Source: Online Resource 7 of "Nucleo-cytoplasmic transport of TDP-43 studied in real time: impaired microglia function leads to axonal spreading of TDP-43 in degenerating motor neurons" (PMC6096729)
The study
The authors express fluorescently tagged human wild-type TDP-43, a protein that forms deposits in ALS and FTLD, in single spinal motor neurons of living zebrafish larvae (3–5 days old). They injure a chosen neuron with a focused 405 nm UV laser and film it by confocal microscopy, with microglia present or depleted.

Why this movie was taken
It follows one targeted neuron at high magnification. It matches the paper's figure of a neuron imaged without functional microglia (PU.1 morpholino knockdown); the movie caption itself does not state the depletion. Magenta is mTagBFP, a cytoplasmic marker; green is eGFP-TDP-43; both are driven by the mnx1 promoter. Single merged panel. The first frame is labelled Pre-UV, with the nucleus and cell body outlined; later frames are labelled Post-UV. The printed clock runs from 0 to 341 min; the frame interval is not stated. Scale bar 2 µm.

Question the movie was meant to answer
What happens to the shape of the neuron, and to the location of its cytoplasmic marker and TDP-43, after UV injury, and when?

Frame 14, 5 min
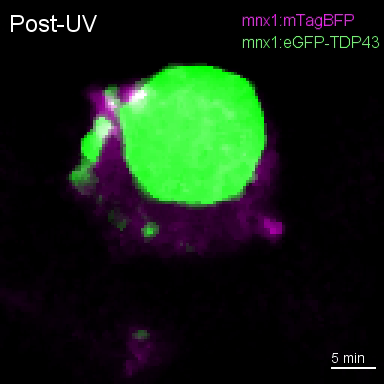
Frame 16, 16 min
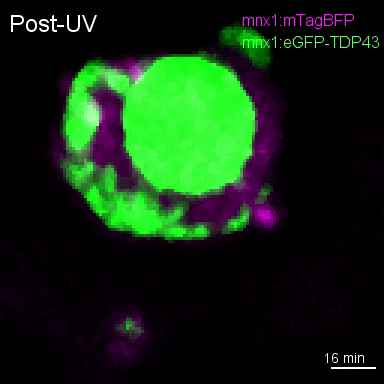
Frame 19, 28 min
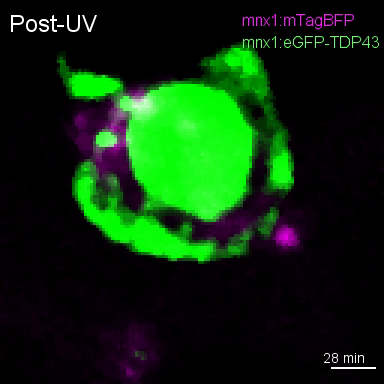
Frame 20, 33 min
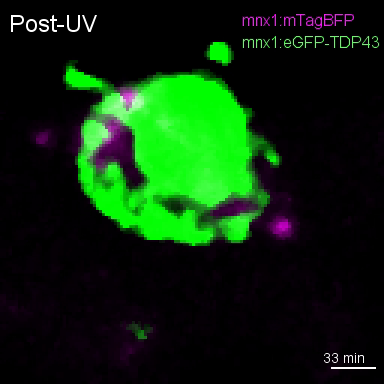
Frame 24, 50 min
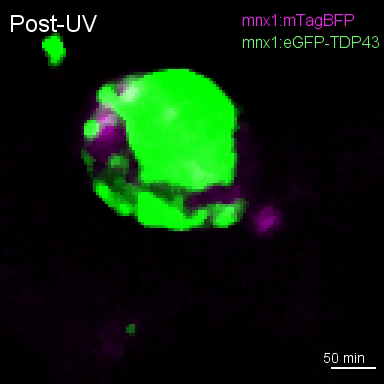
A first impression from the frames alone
TDP-43 builds a rim shell separated from the nucleus by cytoplasm that stays poor in TDP-43. Frames: between 5 and 22 min eGFP-TDP-43 goes from flank clumps to a broken ring at the soma margin. The mTagBFP-containing band next to the nucleus stays poor in TDP-43. Much of the ring (base and later side) looks poor in mTagBFP, so the two markers sort into complementary zones within minutes. Knowledge: simple leakage from the nucleus should give a gradient falling away from the nuclear edge. Inference: TDP-43 is captured near the cortex, enters a compartment that excludes mTagBFP such as blebs or swollen ER cisternae, or lies just outside the membrane. The notes report the pattern, but the apparent exclusion of mTagBFP by the shell is an added clue to its nature.

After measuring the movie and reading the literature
TDP-43 rim is real; strong marker exclusion is not
In one of four zebrafish neurons that could be tested, TDP-43 gathered in the outer cytoplasm after UV injury, but until 22 minutes the soluble marker filled most of that region too, so the apparent sorting of the two proteins is mainly an effect of the coloured overlay.

A neuron injured by UV loses the barrier that keeps TDP-43 nuclear. The first reader saw TDP-43 form a shell at the cell margin and proposed that the shell excludes the soluble marker mTagBFP, pointing to blebs, swollen ER or a position outside the membrane. The decisive controls (raw z-stacks, eGFP alone, organelle markers) are not available here.

The shell is real in this one cell. Outer green rises several-fold from 5 to 22 min. A smaller outer peak and a perinuclear trough were already present before injury. I first thought that the ring followed earlier TDP-43 deposits by angle, but cell geometry predicts the ring almost equally well (0.69-0.73 against 0.74), so that link is weak. The black gap is exaggerated by clipping; the paper's softer 22 min panel shows dim TDP-43 there.

Strong marker exclusion fails. Viewed alone, mTagBFP covers nucleus, gap and shell through 22 min. Matched for depth and direction, shell and gap differ by a few per cent (1.03, 1.03, 0.98), whereas an artificial halving is plainly detected (0.55-0.57). Against this, omitting the bright upper-left patch gives medians of 0.81-0.98 and unmatched means 20-35% lower in the shell, and one outer arc at 22 min is marker-poor. Mild or local depletion is therefore open; two complementary zones are not supported. In the merge, saturated green hides faint magenta.

Separation does come later. Between 22 and 28 min, marker outside the patch falls by 65% while cytoplasmic green does not fall. The paper reports loss of cytoplasmic fluorescence within minutes of full expansion. Leakage of soluble marker with TDP-43 left behind is the simplest reading; that the TDP-43 is bound or insoluble is untested, and a focus shift is not excluded.

The persistent shell appears in 0 of 3 other testable movies: one falls from core to edge throughout, one does so in 7 of 9 frames, and one becomes flat or slightly humped late. No wider claim is made.

The paper plots both ring and whole-cell marker in Fig. 6 without describing a ring or sorting; its legend mentions fragments collecting at the membrane. Passive exit of TDP-43 is known and could explain escape. A soluble protein need not keep a standing gradient, so an outer peak suggests retention sites (inference), of unknown nature. Overall: an already published pattern, with a mistaken added inference, and a modest unstated point about TDP-43 remaining after the marker leaks, seen in one cell.

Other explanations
1) Blebs or swollen ER that exclude mTagBFP. Against: near-equal marker in most of the shell. For: the outer upper-right arc at 22 min and green pieces at 28-33 min have little blue. 10%, local only; no ER or membrane marker.
2) Shell outside the membrane. Against: only 0-9% of ring area is outside the marker-positive soma up to 22 min. 3%.
3) Fresh capture at an injury-modified cortex. Not excluded; the weak angular test leaves it open. For: outer fifths rise several-fold. Against: outer peak already present before UV. About 30%.
4) Ring made wholly by deconvolution or clipping. Deconvolution is stated for Fig. 6, inferred for the movie. Against: ring is thick, granular, grows, and is nearly absent at 5 min. 10% for the ring; clipping does deepen the gap.
5) Out-of-focus blue fills a truly marker-free shell. Needs the z-stack; untested. 10-15%.
6) The first reader's premise that leakage should fall away from the nucleus: free protein equilibrates over micrometres in seconds (established knowledge), so a standing gradient is not required.
These concern different aspects and do not sum to one.

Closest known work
Nearest: PMC6096729 (source, opened): same cell, ring plotted in Fig. 6ci, not named. What is left as new is only the unstated contrast of retained TDP-43 against lost marker at 28 min. PMC5935693 (passages opened): TDP-43 leaves the nucleus mainly by passive diffusion in cultured cells; no rim pattern in the passages read. PMC4553390 (passages opened): same UV ablation in zebrafish spinal neurons, shrinkage, blebbing, AnnexinV within minutes; no TDP-43 in the passages read. PMC7035286 (passages opened): light-driven mislocalisation and foci of TDP-43 in zebrafish; no rim shell in the passages read. PMC3843686 (abstract only): ER stress drives cytoplasmic TDP-43 and stress granules; a lead only.

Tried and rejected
Angular match of ring to pre-UV TDP-43 (r=0.74) was first taken as evidence; cytoplasm geometry explains most of it, so it was withdrawn. Raw shell/gap medians in blue are slightly lower in the shell at 16-22 min (47 v 51; 45 v 51), reduced or removed by matching but not fully without the patch. Pixel correlation of channels is near zero (0.11, 0.04, 0.07 at 11-22 min), not negative. The first matched test at 28 min dropped 84% of the ring because its mask required mTagBFP; redone with a union mask, 28-44 min gives weighted 0.20, 0.68, 0.71, 0.63 (medians 0.59-0.78), with 0.84 at 28 min without the patch on 7 bins, noisy but mostly depleted. Nuclear loss cannot be measured (saturation). Frozen and duplicate frames discounted. A check failed with a syntax error. Seven literature searches gave no peripheral-ring match.

